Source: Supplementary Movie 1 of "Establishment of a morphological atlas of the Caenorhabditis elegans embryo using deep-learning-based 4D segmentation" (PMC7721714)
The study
The authors film living C. elegans embryos by confocal microscopy and use an automatic pipeline, CShaper, to segment cell membranes in 3D and name cells from nucleus tracing.

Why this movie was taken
It is an example of the pipeline's output for visual inspection. It shows one wild-type embryo (Sample 06) carrying a membrane marker (PH domain::mCherry) and a nuclear marker (histone::GFP), imaged at 21 °C about every 1.5 min. What is seen is a single 3D view of computed cell surfaces, not raw fluorescence. Colours label different cells; they do not report a signal level. Arrows at right point to left, posterior and dorsal. Printed text gives time in minutes, total cells, lost cells and lost ratio; lost cells are those found by nucleus tracing but not successfully segmented. The printed clock runs from 1.39 to 193.21 min. No scale bar is shown.

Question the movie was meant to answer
How do the number, size, shape and arrangement of the segmented cells change over time, and how complete is the segmentation?

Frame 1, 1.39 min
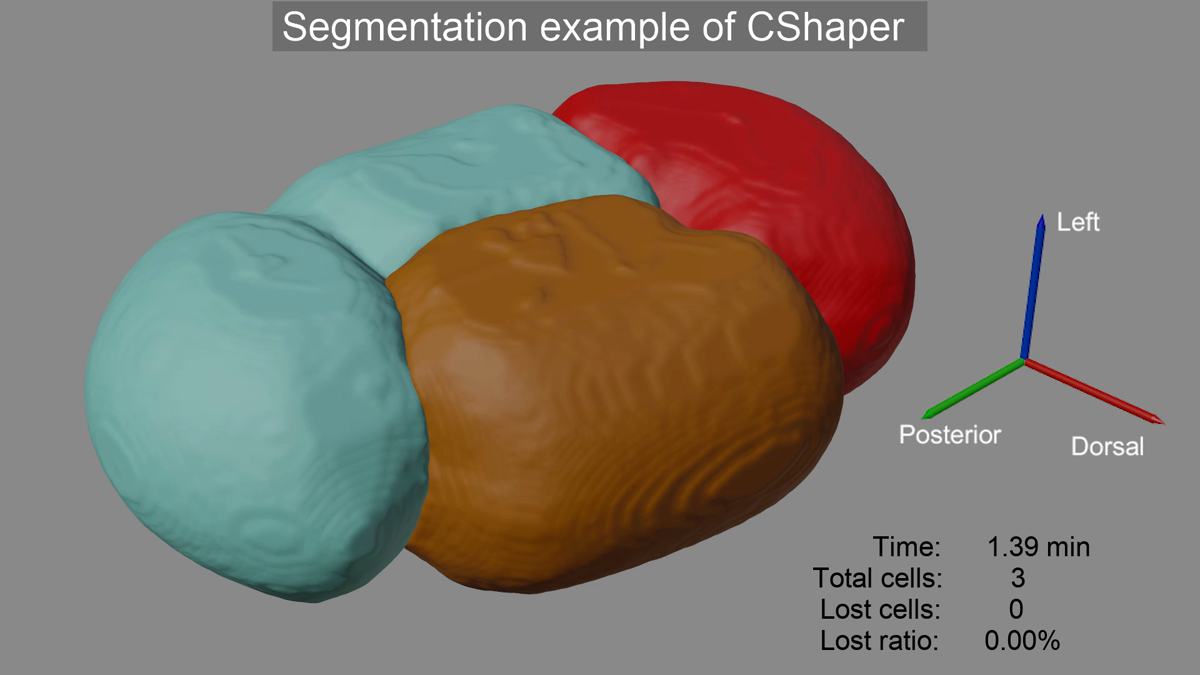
The system is a living C. elegans embryo, in which a nearly invariant lineage of asymmetric and rapid divisions partitions one egg into founder cells. PH::mCherry outlines the plasma membranes and histone::GFP lets each nucleus be traced and named, so these surfaces are computed cell bodies and hue marks identity. The eggshell, not drawn here, confines the cells, and it is known from other work that this confinement, cortical tension, adhesion and spindle orientation together set the arrangement. The movie will test how cell number, size, shape and contacts change, and whether the segmentation keeps up with them.

The embryo is now passing from three cells to four. AB has already divided into two large daughters, most likely ABa at the anterior end and ABp on the dorsal side. P1 is still counted as one cell, yet it forms two lobes that share one identity, with a deep cleft between them. The lobes lie where ventral EMS and posterior P2 belong, so P1 is probably finishing cytokinesis. AB normally divides a few minutes before P1, partly because PAR polarity gives AB more of the mitotic regulators PLK-1 and CDC-25. The lobes and AB daughters already form the four-cell diamond, and no traced cell is lost.

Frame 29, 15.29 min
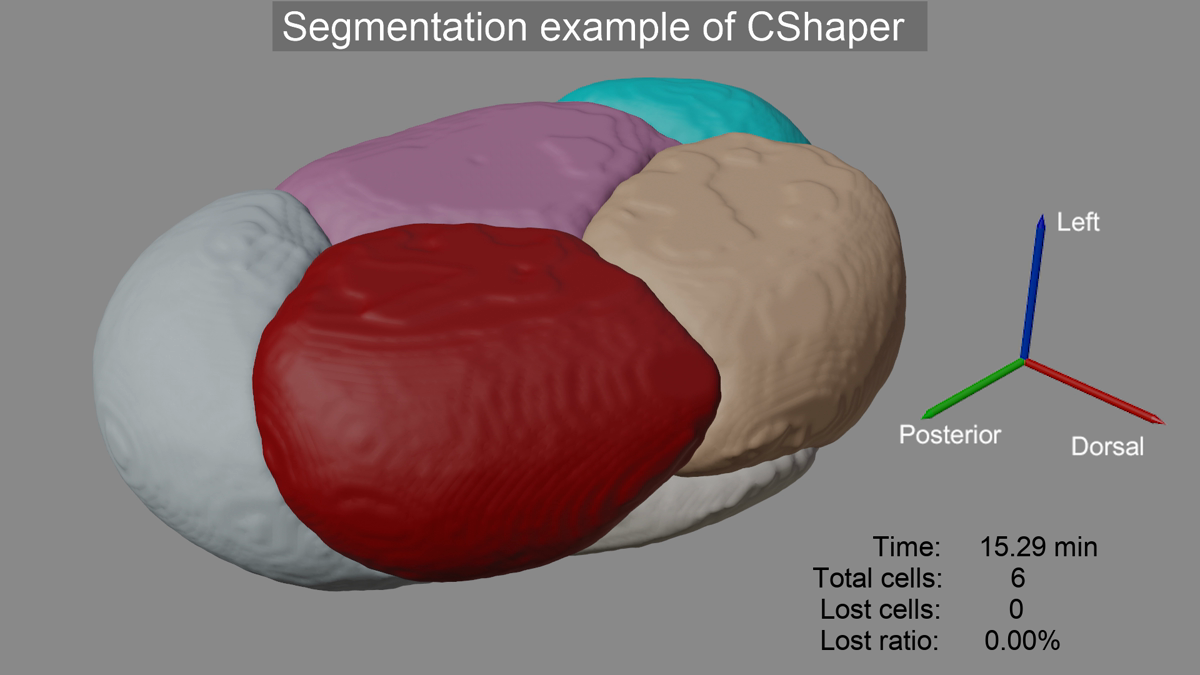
The embryo has gone from four to six cells by dividing only its AB side. P1 finished cytokinesis first: by 2.78 min its lobes carry separate identities, EMS and P2, supporting the earlier reading. The embryo then stayed at four cells until 13.90 min. P2 kept a broad contact with ABp, where, from other work, P2's APX-1 signals to GLP-1/Notch and makes ABp differ from ABa.

At 12.51 min ABp looks rounder and P2 stretches a tapered edge along it, a rearrangement that probably accompanies AB mitosis. At 13.90 min ABa and ABp are both two-lobed while EMS and P2 are whole, so the AB sisters divide in step, each splitting its left side from its right. By 15.29 min the lobes have separate identities and EMS and P2 persist undivided, as expected from their slower cycles.

In other work, chiral actomyosin flows turn both divisions by about 20 degrees, clockwise from the dorsal side, which moves left daughters forward and sets left–right asymmetry [PMC4269833]. Here ABal is only partly exposed and ABpr is a sliver beneath its sister, so the left–right split shows but the skew does not. All six cells remain segmented.

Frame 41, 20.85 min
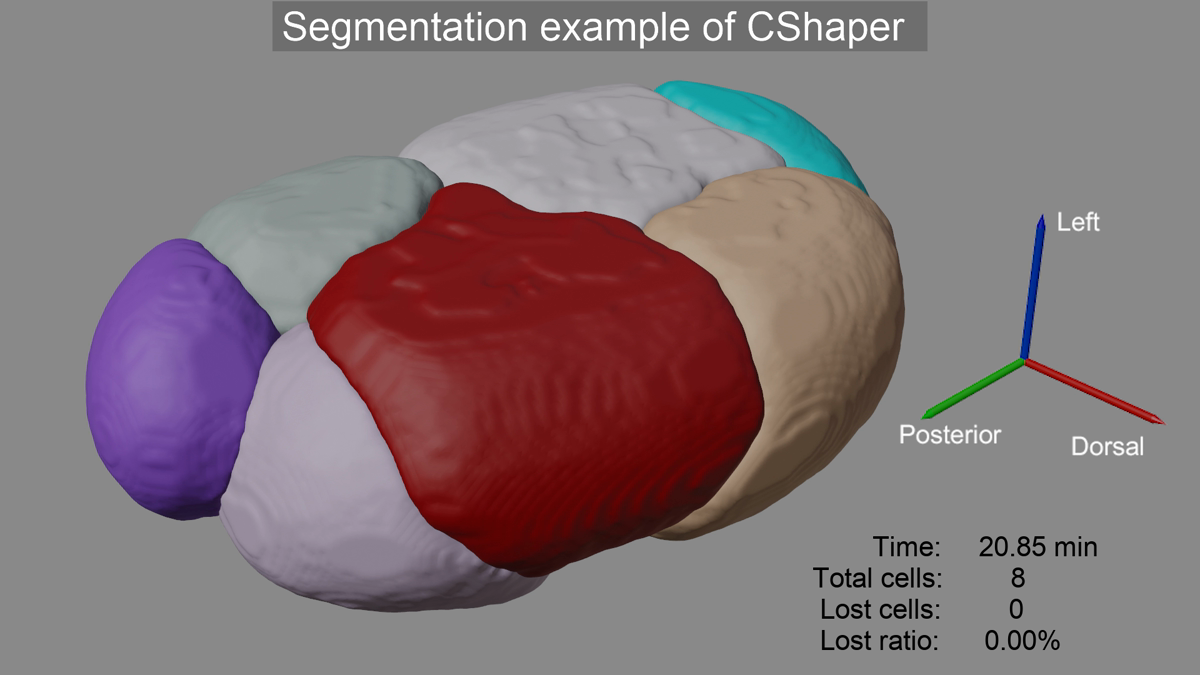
EMS and P2 now divide in turn, taking the embryo from six to eight cells while all four AB daughters stay undivided. EMS constricts first, forming two lobes by 16.68 min that carry separate identities at 18.07 min. The daughter beside P2 is most likely E, the gut founder, and the anterior one MS. In other work, Wnt/MOM-2 and MES-1/SRC-1 signals from P2 orient the EMS spindle and lower nuclear POP-1 in E; the surfaces show only that E forms at the P2 contact.

P2 follows about 2.8 min later, with a furrow at 19.46 min and two cells by 20.85 min. The division looks unequal: the smaller posterior cell touching E is probably P3, the germline precursor, and the larger one against the dorsal AB cells is C. This placement fits the reversed polarity known for P2, which keeps the germline beside the gut lineage. As C forms, the neighbouring AB cell's border straightens and retreats anteriorly, probably through repacking inside the eggshell. No cell is lost.

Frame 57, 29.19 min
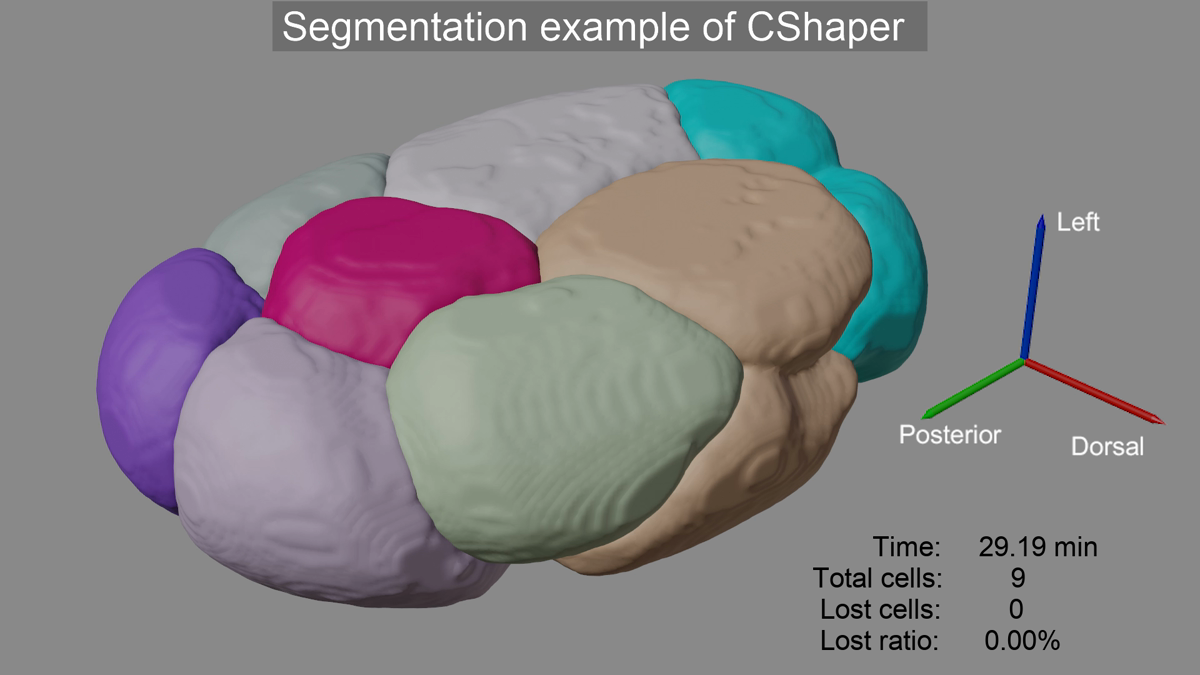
The AB lineage has re-entered mitosis on its roughly 14-minute cycle, while MS, E, C and P3 stay undivided. The dorsal AB cell, probably ABpl, first withdraws its angular edge from between E and MS and becomes smoother by 23.63 min, letting those two meet along a longer border. This fits mitotic rounding, in which cortical tension rises, though lost protrusive activity could contribute.

Between 26.41 and 29.19 min that cell is replaced by two daughters, one toward E and P3 and one on the dorsal side. Two anterior AB cells, likely ABar and ABal, have also become deeply two-lobed, yet each keeps one identity, so cytokinesis is probably unfinished. The count of nine therefore catches a near-synchronous round part-way through; the fourth AB cell, presumably ABpr, is hidden on the right.

The posterior daughter now covers part of E, while C presents a broader surface, suggesting that division itself is repacking neighbours inside the eggshell. No cell is lost.

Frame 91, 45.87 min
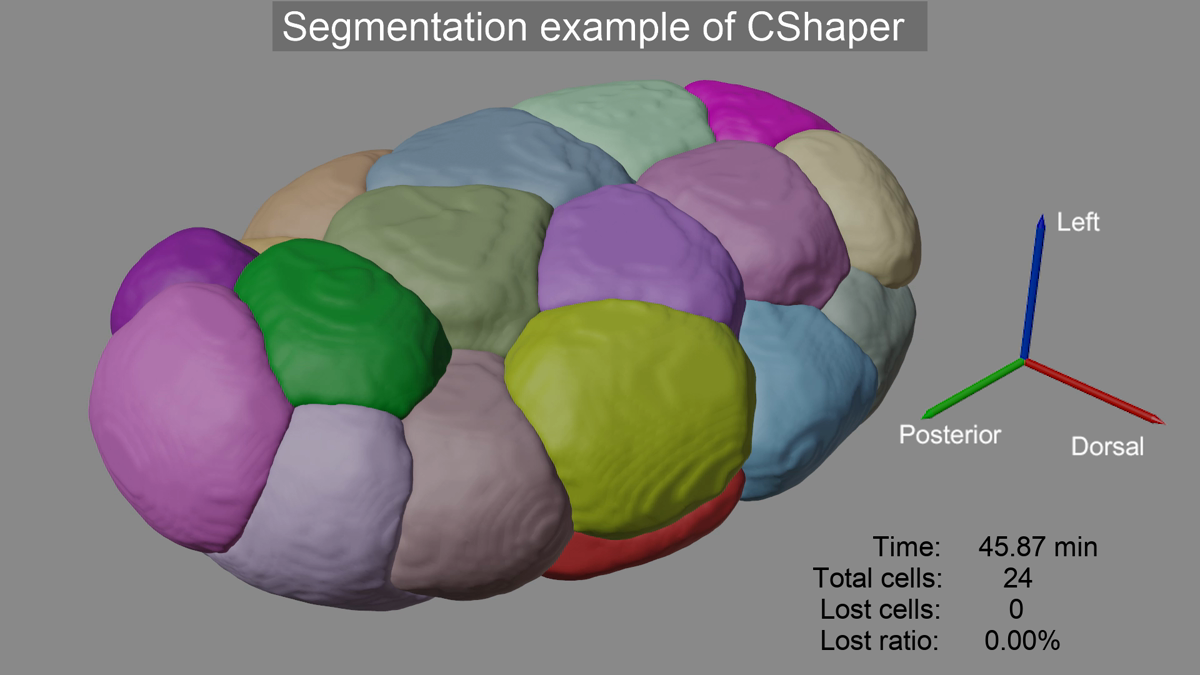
The embryo moves from 9 to 24 cells by lineage-timed cleavage, each lineage keeping its own clock. The AB round finishes by 30.58 min at 12 cells, confirming that the two-lobed cells were in cytokinesis. The next additions are MS (13 cells, 34.75 min), E (14, 36.14) and C (15, 38.92), whose second daughter is almost hidden. P3 becomes two-lobed at 43.09 min.

Then nine divisions fall within 2.8 min. At 44.48 min P3 has already separated and most visible AB cells are two-lobed; by 45.87 they too are pairs. The total fits 16 AB cells, two each of MS, E and C, plus D and P4, so all eight AB cells divided just as P3 finished. P3's smaller daughter, toward E, is probably germline founder P4; the larger is D.

The posterior AB cell, likely ABplp, spreads over C until about 37 min, then rounds up and divides, consistent with interphase spreading followed by mitotic cortical stiffening. Cells shrink as the egg subdivides without apparent growth, and none is lost.

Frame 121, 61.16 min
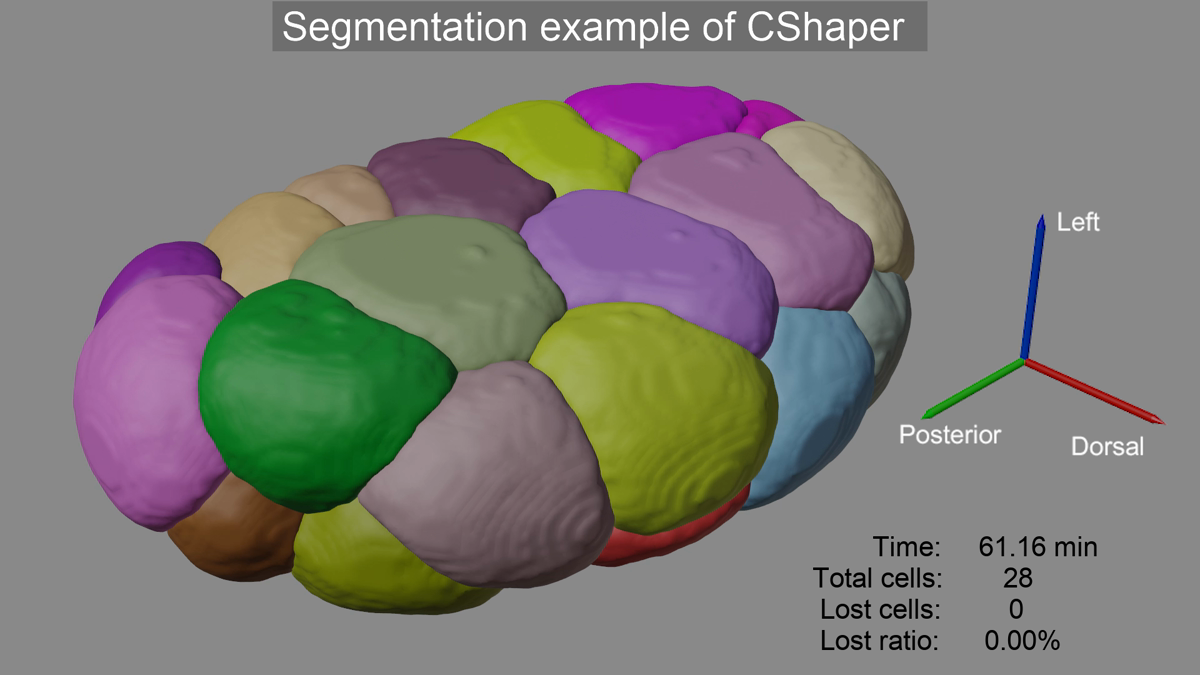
The embryo pauses between AB rounds while MS, then C, advances: it stays at 24 cells until 54.21 min, reaches 26 by 55.60 and 28 by 61.16. The first step replaces two cells on the left-ventral flank, ahead of E, probably MSa and MSp; the posterior one is two-lobed at 54.21. The second includes the visible C daughter beside D, elongated at 59.77 and two cells at 61.16; its sister probably divides out of view. The total now fits 16 AB, four MS, two E, four C, D and P4. MS has thus taken about 21 min and C about 22.

The posterior-left AB cell, likely ABplpp, spreads across the dividing C cell's territory, enlarging its exposed surface until about 58 min. Adhesion and protrusion could drive this, or passive repacking.

E remains undivided. In other studies, its two cells gain a gap phase and start ingressing around the 26-cell stage, when gastrulation begins [PMC3583717]. Both probable E cells still show at the surface, so internalisation is not demonstrated here. No cell is lost.

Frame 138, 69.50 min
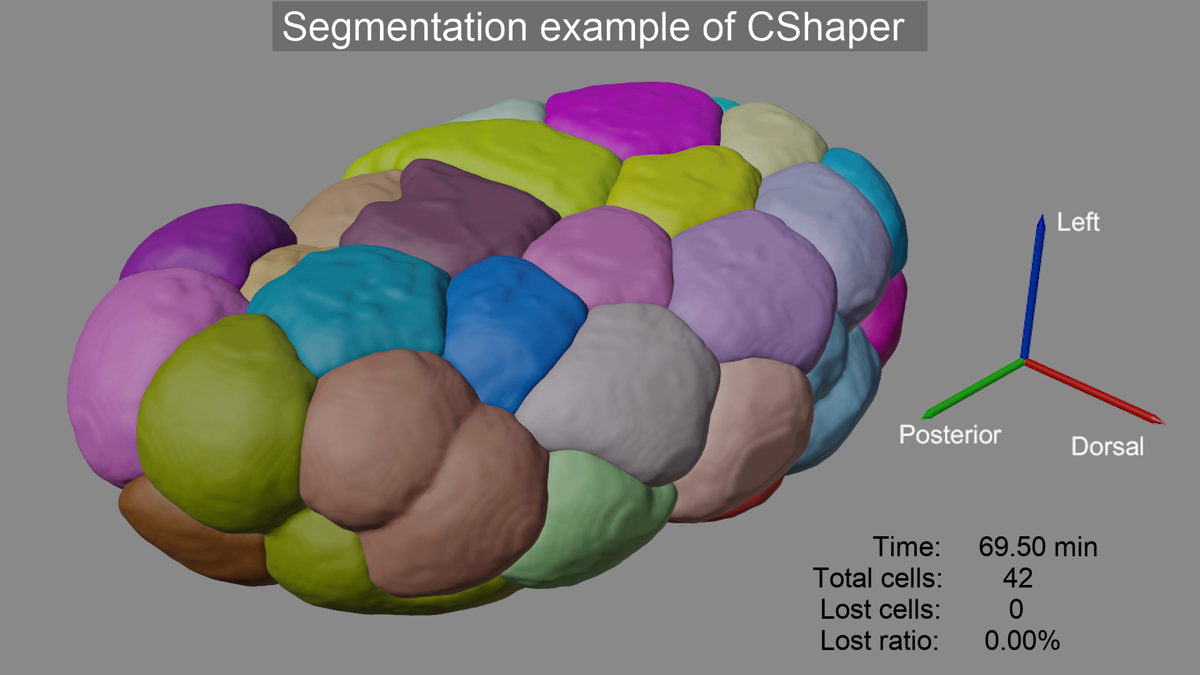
The AB lineage enters its next synchronous cleavage round, while the other lineages appear to wait. The count holds at 28 until 66.72 min, when several AB cells are already pinched or two-lobed, then reaches 34 at 68.11 and 42 at 69.50. Fourteen divisions among 16 AB cells fit this total, leaving two unfinished. About 23 min separate this round from the last, against roughly 15 min before, so AB cycles are lengthening, perhaps through slower S phase as embryonic volume is subdivided.

Mid-flank AB cells separate first; the posterior cell likely to be ABplpp and an anterior one are still two-lobed at 68.11, then resolve into daughters. The creased posterior pair at 69.50 is probably two cells given the same hue: a new daughter of ABplpp and a cell born one frame earlier from its anterior AB neighbour. Both are therefore AB cells, and shared hue alone does not prove unfinished cytokinesis, as earlier notes assumed.

Meanwhile one probable E cell shrinks to a sliver at the surface as its neighbours, including likely MS cells, spread. This suggests the start of ingression, though the oblique view leaves passive covering possible. No cell is lost.

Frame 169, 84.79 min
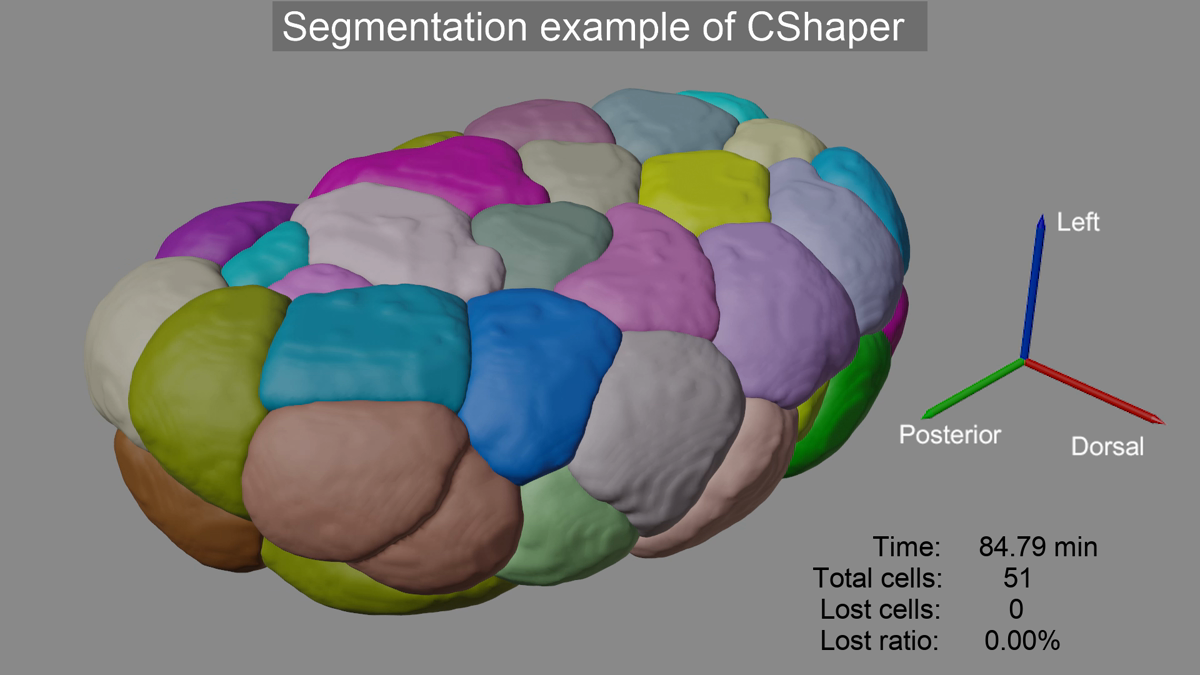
The embryo completes its AB round, then hands division to the ventral lineages. Reaching 44 cells by 70.89 min fits 32 AB cells and supplies the two divisions still owed. The later additions fit D (45 at 75.06), both E cells (47 by 77.84), then all four MS cells (51 by 83.40). D is two-lobed at 73.67 and two cells at 75.06; the left-ventral MS cells become two-lobed and separate in two steps, by 80.62 and 83.40. AB, C and P4 wait. The dorsal pair sharing one hue stays creased throughout, supporting two cells rather than stalled cytokinesis.

The probable E surface narrows to a sliver by 76.45 and disappears by 77.84 as MS and posterior neighbours close over it. This strengthens the case for ingression; in other work E accumulates apical myosin while MS cells extend across it [PMC3583717]. Small faces with new identities then open in the gap from 79.23 min. P4 and both D daughters are separately visible around it, so these are probably E daughters, which would mean that internalisation is not yet complete. No cell is lost.

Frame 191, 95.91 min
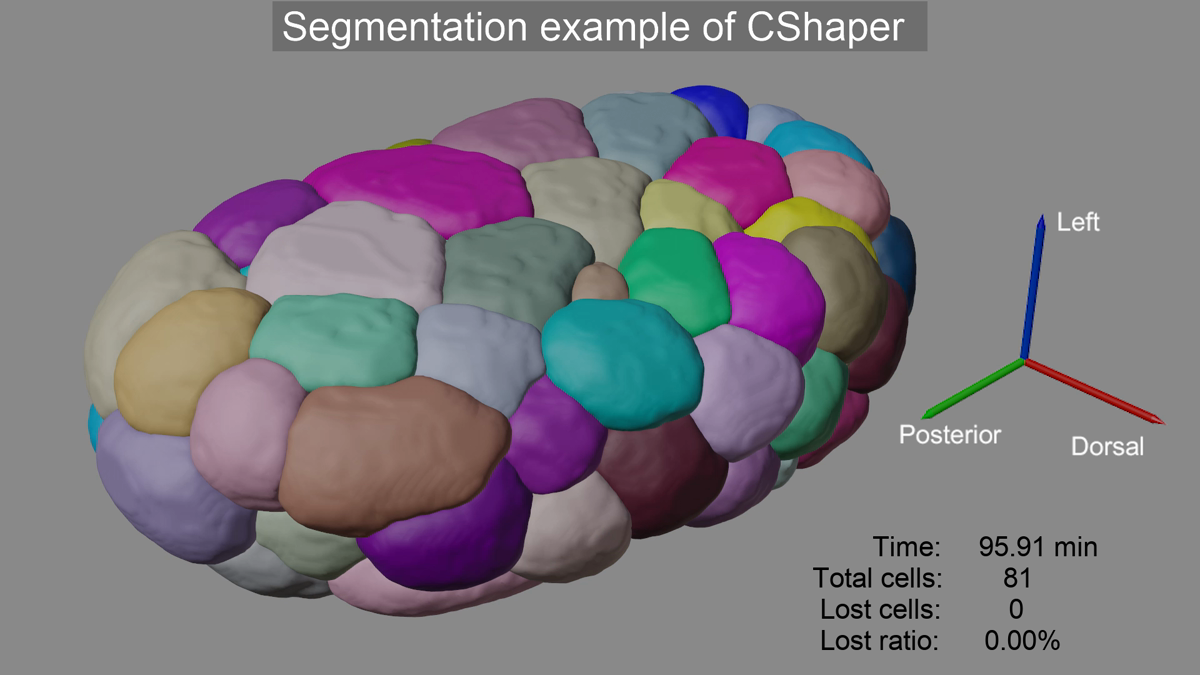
The C lineage opens this wave and the AB lineage follows in its next near-synchronous round. The count holds at 51 until 90.35 min, while P4 and the recently divided MS, E and D also wait. The first cell replaced by two, at 91.74, is the posterior-right cell present since C divided near 61 min, so it is a C granddaughter; the other visible C granddaughter has divided by 94.52. Their cycle is therefore about 31–33 min.

AB cells then divide in a burst, taking the count from 53 to 63 and 81 between 93.13 and 95.91. A dorsal AB cell has rounded and its neighbour is deeply waisted at 93.13, as expected of mitotic rounding and cytokinesis. If all four C cells have doubled, 81 cells leaves 58 AB. This round follows the last by about 25 min, so AB cycles remain long.

Large left-flank cells, mainly MS, keep their identities throughout. One partner of the creased dorsal AB pair persists while the other divides, confirming two separate cells.

The small faces in the former E gap shrink to a speck as neighbours close over them. P4 and the D daughters remain separately visible, so the covered cells are probably E daughters; active ingression and passive covering are not distinguished. No cell is lost.

